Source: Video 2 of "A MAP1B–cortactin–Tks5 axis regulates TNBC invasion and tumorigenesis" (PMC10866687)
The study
The authors reduce or remove MAP1B in human triple-negative breast cancer cell lines and examine growth, migration, invasion and invadopodia. Invadopodia are actin-rich protrusions of the plasma membrane that can degrade the extracellular matrix; cortactin, an actin regulator, is one of their components.

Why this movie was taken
It is the MAP1B knockdown half of a pair; Video 1 shows mock-transfected cells. The cells are MDA-MB-231 stably expressing cortactin-GFP (green, marks where cortactin is) and transfected with MAP1B siRNA; which siRNA was used is not stated. Cells were seeded on gelatin- or fibronectin-coated glass-bottom dishes, cultured for 3–7 h, then filmed live by confocal microscopy. The paper analyses cortactin-GFP dots on the ventral (lower) cell surface, which it calls invadopodia-like structures. Single panel, one image every 5 min for 1 h, played at 3 frames per second. No clock or scale bar is visible in the frames supplied.

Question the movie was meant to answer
How does cortactin-GFP behave over time in cells treated with MAP1B siRNA?

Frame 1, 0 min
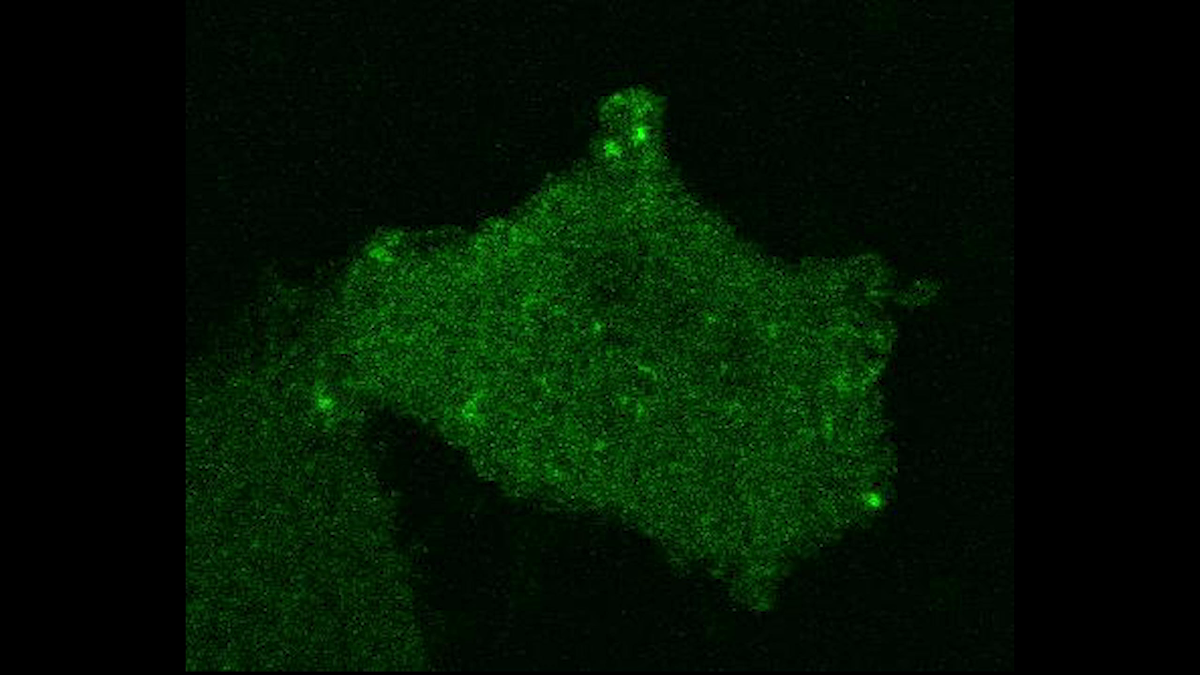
An MDA-MB-231 breast cancer cell treated with MAP1B siRNA has spread on its matrix-coated dish and touches a neighbour. Its cortactin-GFP reports where this actin regulator gathers. Cortactin binds branched actin and the Arp2/3 complex and stabilises the network. In invasive cells it is recruited to ruffling edges, endocytic sites and the cores of invadopodia, where Src-family phosphorylation helps drive actin assembly and proteases are later delivered to digest matrix. MAP1B binds both microtubules and actin, so its loss could affect how such cores form, how long they last or how they are supplied; the film tests this by following cortactin for an hour.

At the start most cortactin is dispersed through the cytoplasm, giving a fairly even signal, slightly weaker over a central area that may be the nucleus. The strongest accumulations lie at the periphery: two spots in a narrow protrusion, and others along the margin and near the contact with the neighbour, probably sites of local actin assembly. Beneath the cell body only a few small, faint dots and a short streak stand out. These could be nascent invadopodia-like structures, endocytic actin patches or noise. One frame cannot show their lifetime, and without a matrix readout their degradative activity is unknown.

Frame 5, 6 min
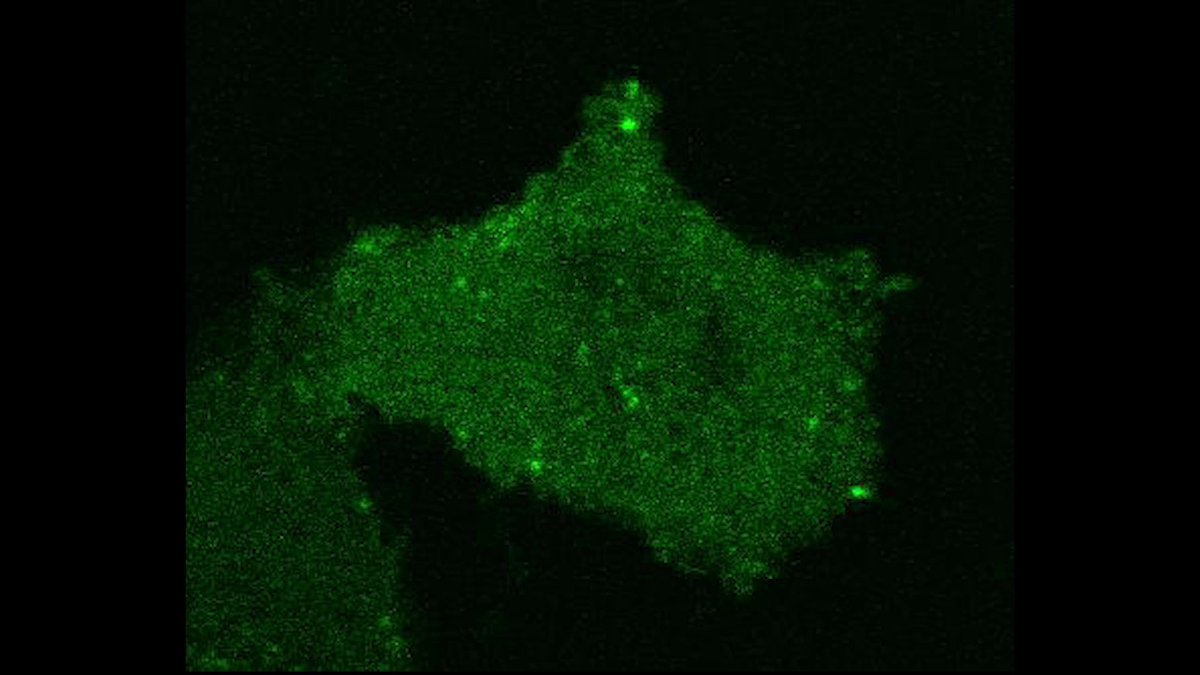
Cortactin is redistributing among small sites while the cell keeps its overall shape. The neighbour's edge moves the same way as this cell, so the small displacement is probably drift, not migration.

Allowing for that, the spot on the outer margin and one of the two in the narrow protrusion persist and stay bright, whereas the protrusion's second spot is gone and a weaker one sits at its tip. The accumulation near the cell contact has faded, and a new bright dot lies along the lower margin. The protrusion's base has also filled out on one flank, probably through local actin-driven spreading.

Beneath the cell body, a faint dot near the centre now appears as a brighter, slightly elongated cluster, and another has appeared toward the neighbour. Several earlier dots cannot be matched. Such turnover suggests cortactin exchanging on short-lived branched-actin patches, either endocytic or early invadopodia-like, though the sampling interval could miss whole lifetimes and some faint dots may be noise. Without the mock-transfected cell, none of this can be assigned to MAP1B loss.

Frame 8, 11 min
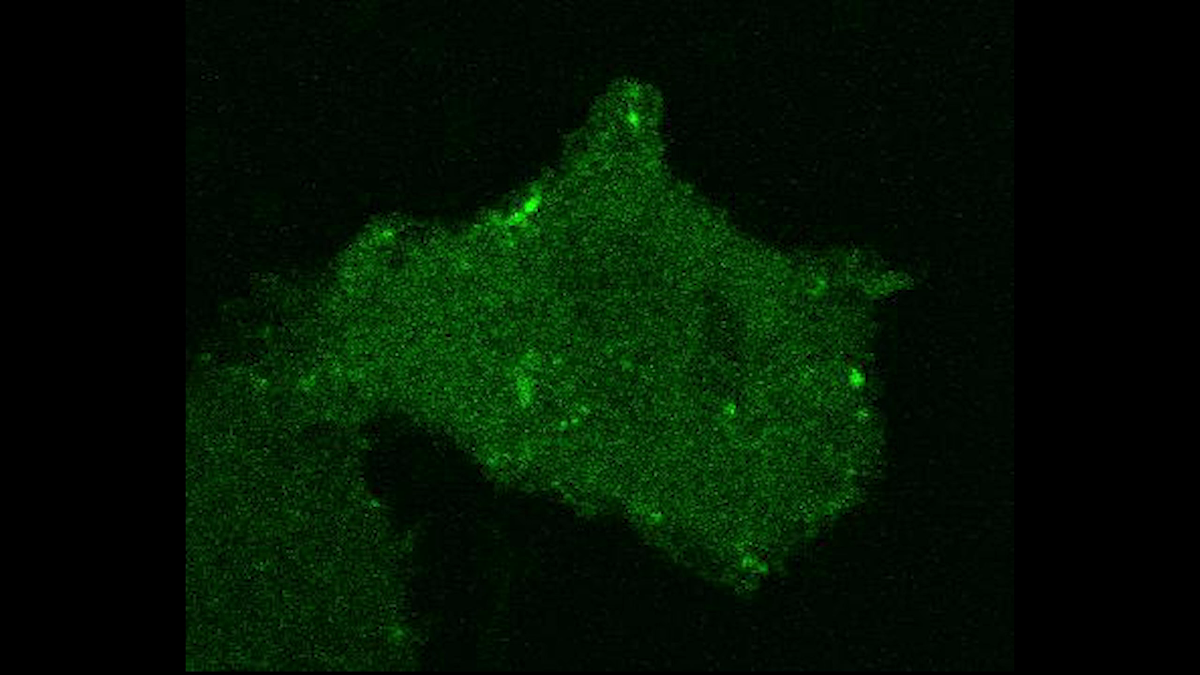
The cell is turning over most of its ventral cortactin sites between samples, while a few peripheral ones hold. Its clearest new site is a short bright band along the margin beside the narrow protrusion, where cortactin was only diffusely enriched before. The shape suggests a ruffle or edge network of branched actin rather than an invadopodial core, yet the edge there has not clearly advanced.

The outer-margin spot that lasted through the first two frames is gone, and a faint site further along that margin has brightened. The protrusion's spot persists but is weaker.

Beneath the cell body, the central cluster has vanished; a broader, elongated patch and a short row of small dots now lie nearer the neighbour. Movement is possible, but separate disassembly and assembly seems likelier. Invadopodia in other work last from minutes to hours (PMC10006204), so single-sample dots fit endocytic patches or invadopodia-like precursors that failed to stabilise, though a short-lived invadopodium is not excluded. Whether MAP1B loss contributes cannot be judged here.

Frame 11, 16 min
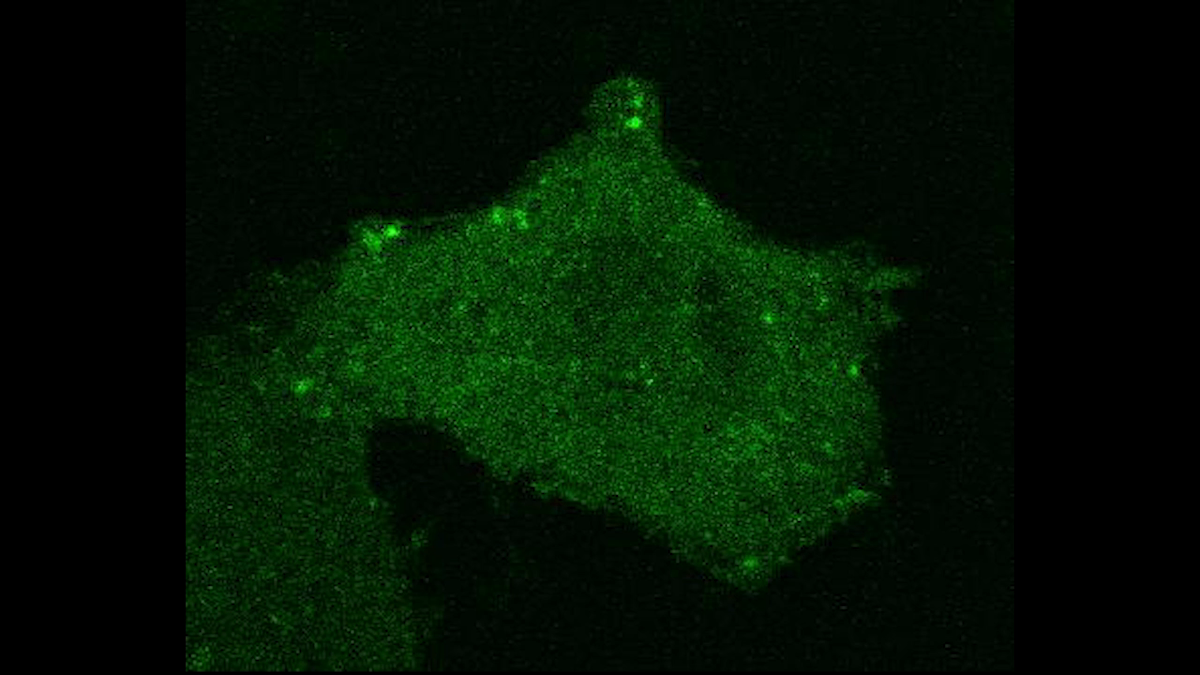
The cell now holds its clearest cortactin sites at the periphery, while those beneath the body again fail to last. The band beside the narrow protrusion has resolved into two spots lying toward the neighbour, so its actin network has probably partly disassembled and reassembled rather than pushed out a ruffle; the edge has not advanced. The next corner along that margin has brightened into a cluster, and a site near the cell contact has strengthened. The protrusion's main spot persists and is brighter again, making it the longest-lived site so far, whereas the outer-margin spot has weakened.

Beneath the body, the elongated patch, the row of dots and the brighter dot nearer the outer margin are gone. Only a few dots appear elsewhere, one fairly clear. Sites seen in just one frame probably lasted under about 10 min, which fits endocytic patches or unstable precursors, though a small focus change could also hide ventral dots.

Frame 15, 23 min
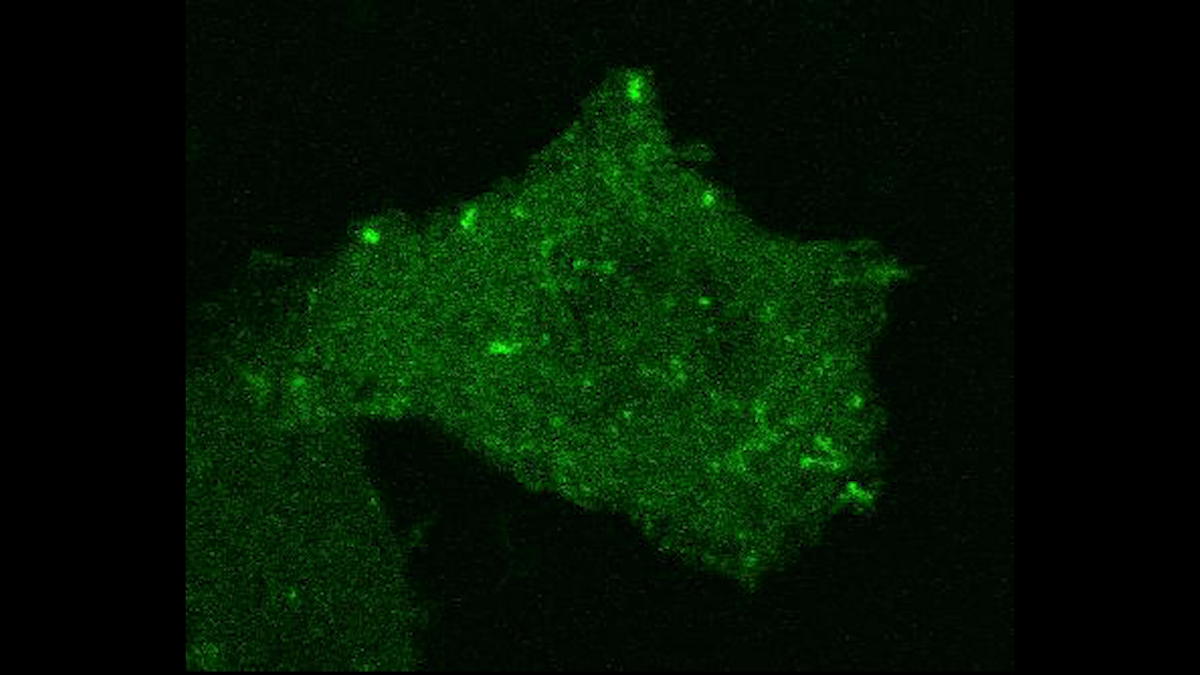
The cell now shows more cortactin sites beneath its body than in any earlier frame, probably from a burst of branched-actin assembly. The brightest is a short streak toward the neighbour, where nothing stood out before. A small row has appeared over the dim central area, with scattered dots nearby and irregular clusters toward the outer lower corner, where the edge site has also brightened. Such streaks could be merged dots or invadopodia-like structures; only persistence would favour the latter over endocytic patches. A focal plane nearer the ventral surface could also reveal them together.

At the periphery, the protrusion has tapered and its cortactin is concentrated near the tip. Its long-lived basal spot has either disassembled or moved forward and merged with the tip site. A new spot marks its outer flank, near a small outgrowth. The margin toward the neighbour has advanced slightly, leaving one bright cortactin site behind the edge, consistent with modest actin-driven protrusion.

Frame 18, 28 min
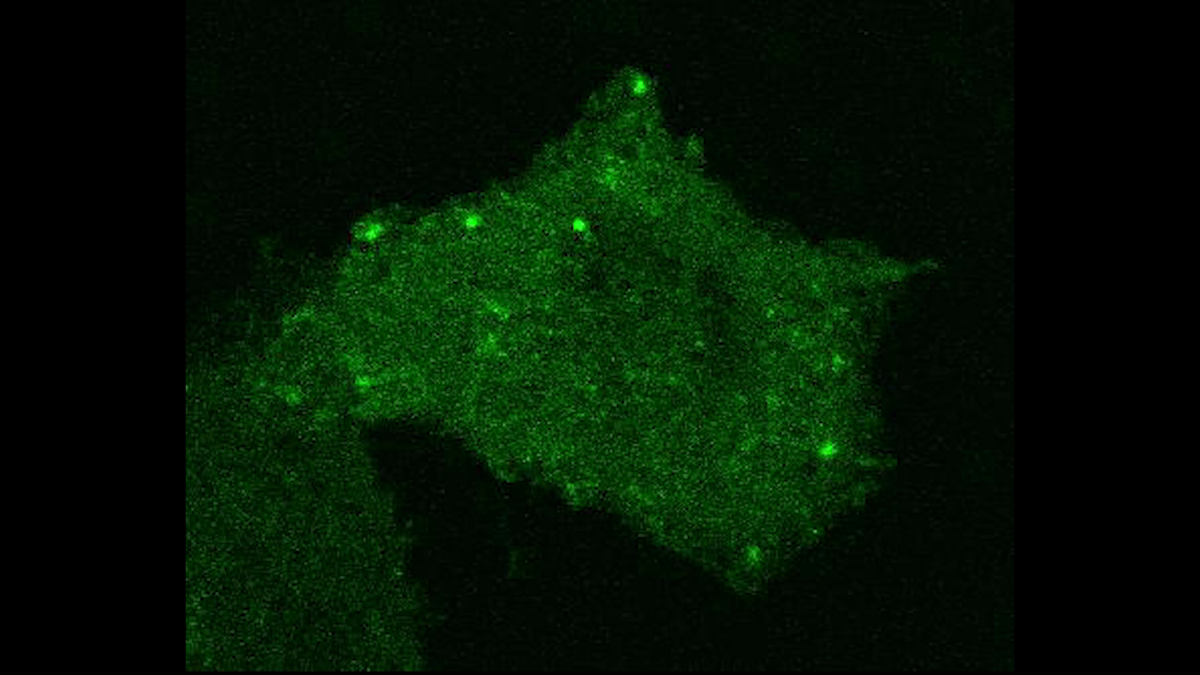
The cell has lost most of the ventral cortactin burst, leaving fewer, more compact sites, so those branched-actin patches were largely transient. The streak toward the neighbour has given way to faint patches nearby, and the row over the dim central area is gone. A round, bright dot has appeared beside that area, probably through new assembly, since the row lay some distance away.

Toward the outer lower corner, the irregular clusters are replaced by one bright dot at nearly the same place. The network may have condensed into a core or been replaced by a new one. Both dots are candidate invadopodia-like structures if they last.

Peripheral sites are steadier: the protrusion's tip spot and the two along the margin toward the neighbour persist, while the flank spot is gone. The thin process on the outer side has lengthened as its cortactin faded, suggesting filopodium-like extension. Such mixed gains and losses make a focus shift alone an unlikely explanation.

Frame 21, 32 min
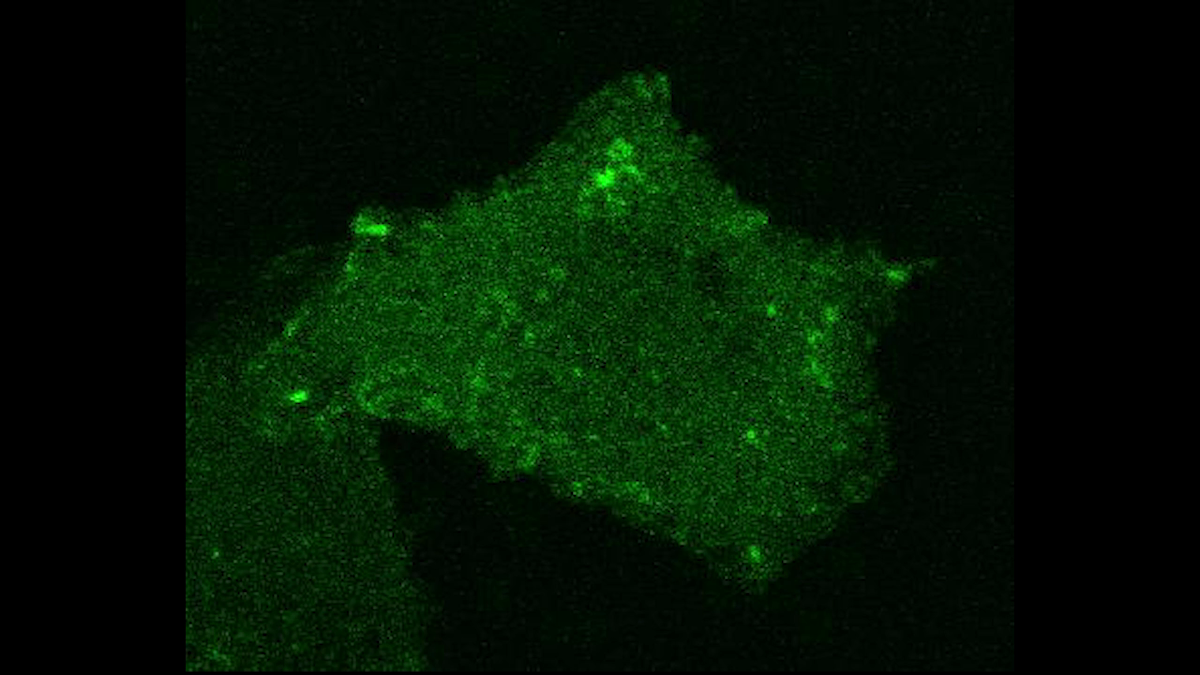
The cell has dismantled both candidate invadopodia-like dots from the last frame, so neither had stabilised: the round one beside the dim central area and the one toward the outer lower corner each lasted less than about 10 min as bright, compact sites.

Meanwhile cortactin has built up at the base of the protrusion, where a faint patch has become an irregular cluster of bright spots. This is probably local branched-actin assembly on an existing site; the cluster could be grouped invadopodia-like precursors, endocytic patches or a dorsal ruffle.

At the contact, the cell has pushed a lobe across the neighbour's territory. Its edge now shows as a cortactin-lined oblique front, advanced since 23 min, and a small loop of cortactin lies behind it, so actin-driven spreading probably continues where the cells overlap.

The protrusion's tip spot is gone without the tip advancing. Along the margin toward the neighbour, one spot has disappeared while the corner site remains as a short band. Cortactin has gathered at the base of the thin outer process, near a new row of ventral dots. A small separate dot beside that row lies where a weaker one sat at 28 min and a clearer one at 16 min, so this site may be recurring.

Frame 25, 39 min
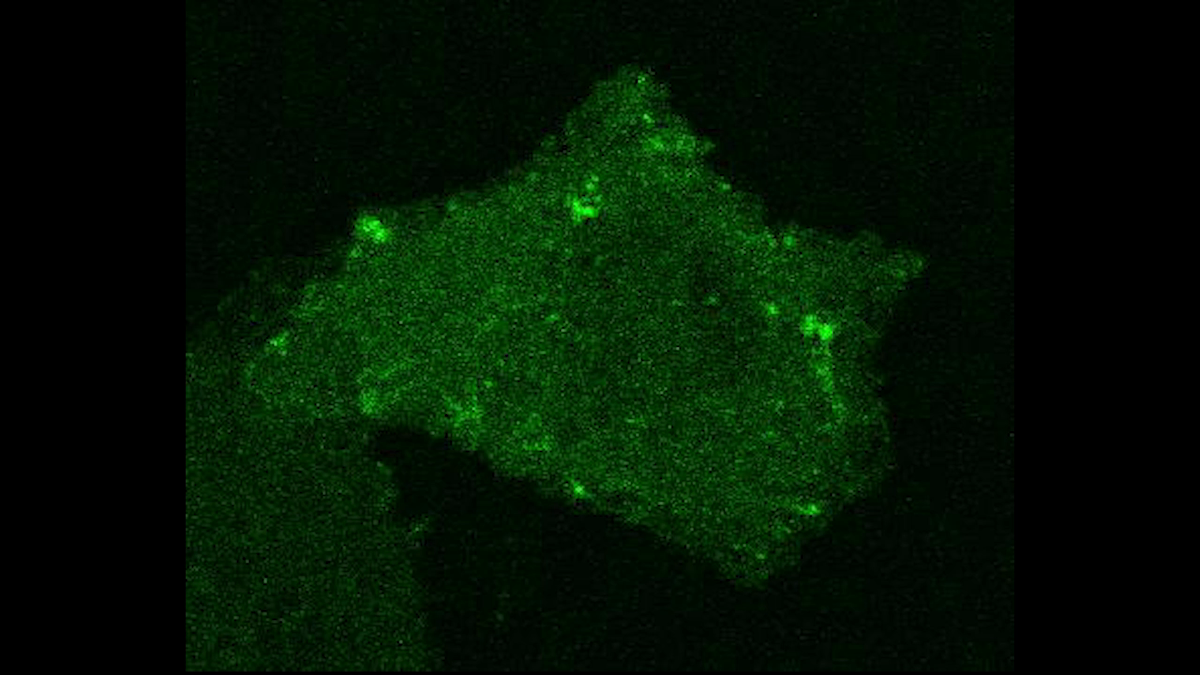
The cell has now kept and strengthened a group of cortactin sites beneath its body. The row of dots near the outer margin has become a bright pair with a fainter tail, and the small dot beside it has held its place and brightened slightly. This dot is the clearest sign so far of one ventral site lasting between samples, as expected if branched actin is reinforced at an invadopodia-like structure. The pair's parts do not match the row one for one, so it could be successive endocytic patches in one active zone.

The protrusion-base cluster has been replaced by a compact, arc-shaped one closer to the cell centre. It may have been carried inward by actin flow or an inward-moving dorsal ruffle, or it may have disassembled and re-formed nearby; the frame spacing leaves this open.

The lobe lying across the neighbour has kept its ground, with a new cortactin site along its oblique front, while the loop behind it has opened into a bright spot and an arc. The thin outer process has lost its basal cortactin and shortened slightly. The lowest-corner site and the old contact site are gone, and new ones have appeared on the lower margin and toward the outer lower corner. The corner site toward the neighbour persists, so edge sites also differ widely in stability.

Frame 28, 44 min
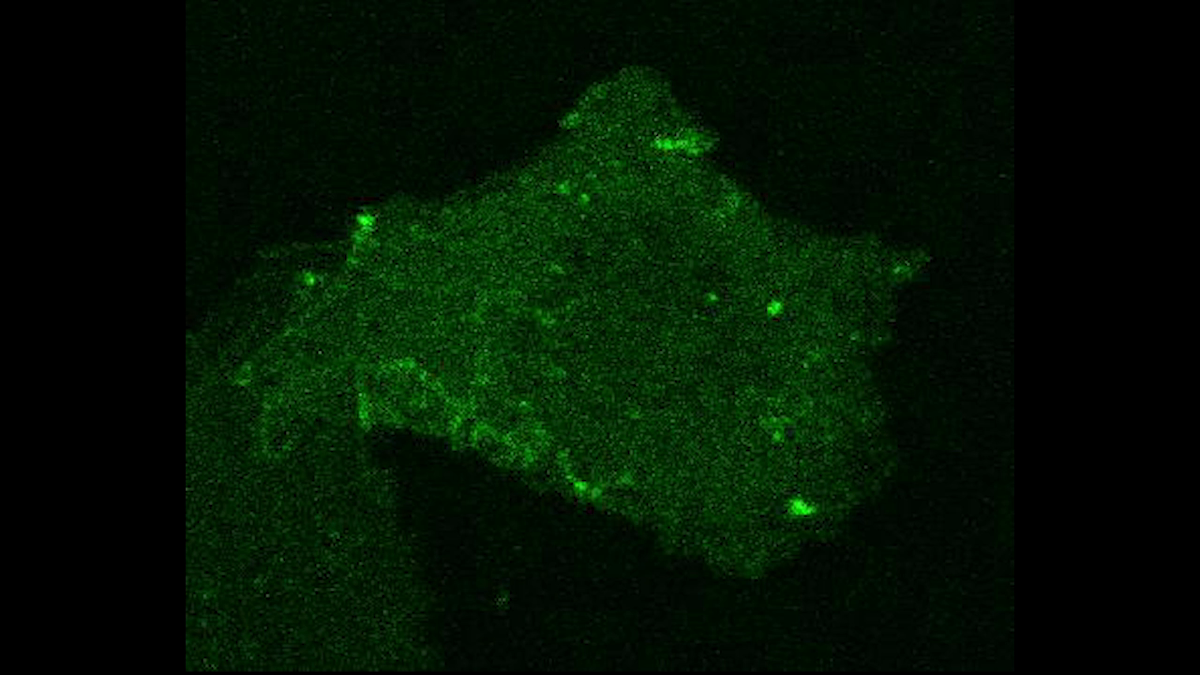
The cell has dismantled the bright cortactin pair near the outer margin and most of its tail, while the small dot beside it has brightened into a compact spot. That dot has kept its place across the last three samples, and a fainter dot sat there at 28 min, so it is the best candidate for a stabilising invadopodia-like structure. Continued branched-actin assembly there would explain the gain, though repeated endocytosis at one spot remains possible. A fainter dot over the dim central area has also persisted and sharpened slightly.

The arc near the protrusion base has shrunk to two small dots, as if its network mostly disassembled. On the protrusion's outer flank, diffuse cortactin has consolidated into a streak reaching the edge, probably a ruffle or local edge network.

The cell's lobe over the neighbour has extended again and now ends in a narrow point. Behind it, the arc near the contact has enlarged into an irregular, loop-like band that runs on along the lower margin, suggesting ruffling where the cell spreads. Edge sites at the outer lower corner, lower margin and corner toward the neighbour persist, and the first two are brighter.

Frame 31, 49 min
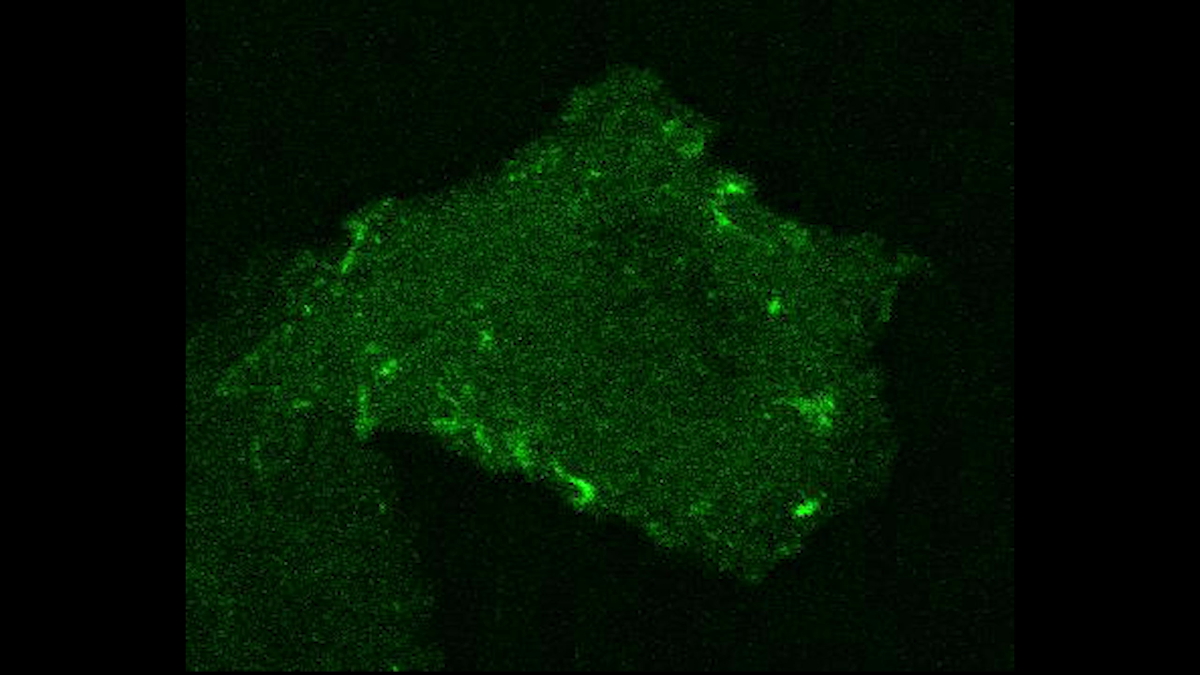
The cell has now kept one compact ventral cortactin site in place across four consecutive samples. The dot toward the outer margin remains bright but no longer strengthens; three sampling intervals give it at least about 15 min, and weaker dots at the same place earlier make a longer or recurring site possible. That favours repeated reinforcement over a single endocytic event, although successive endocytosis at one spot and its matrix-degrading activity remain untested. The fainter dot over the dim central area has almost gone, so apparent stabilisation was not general.

Elsewhere, branched actin is probably being rebuilt near edges. Along the lower margin, a weaker site has become a bright elongated band, and the loop near the contact has resolved into streaks and dots that continue it. The protrusion's flank streak has broken into small patches, while a bright hook-shaped pair has formed further along that margin, where the edge bulges slightly, suggesting a local ruffle. An irregular patch has also appeared inside the outer margin; its shape argues against a single core.

The pointed lobe over the neighbour reaches further than before. The site at the corner toward the neighbour has stretched and dimmed, while the outer lower-corner site persists.

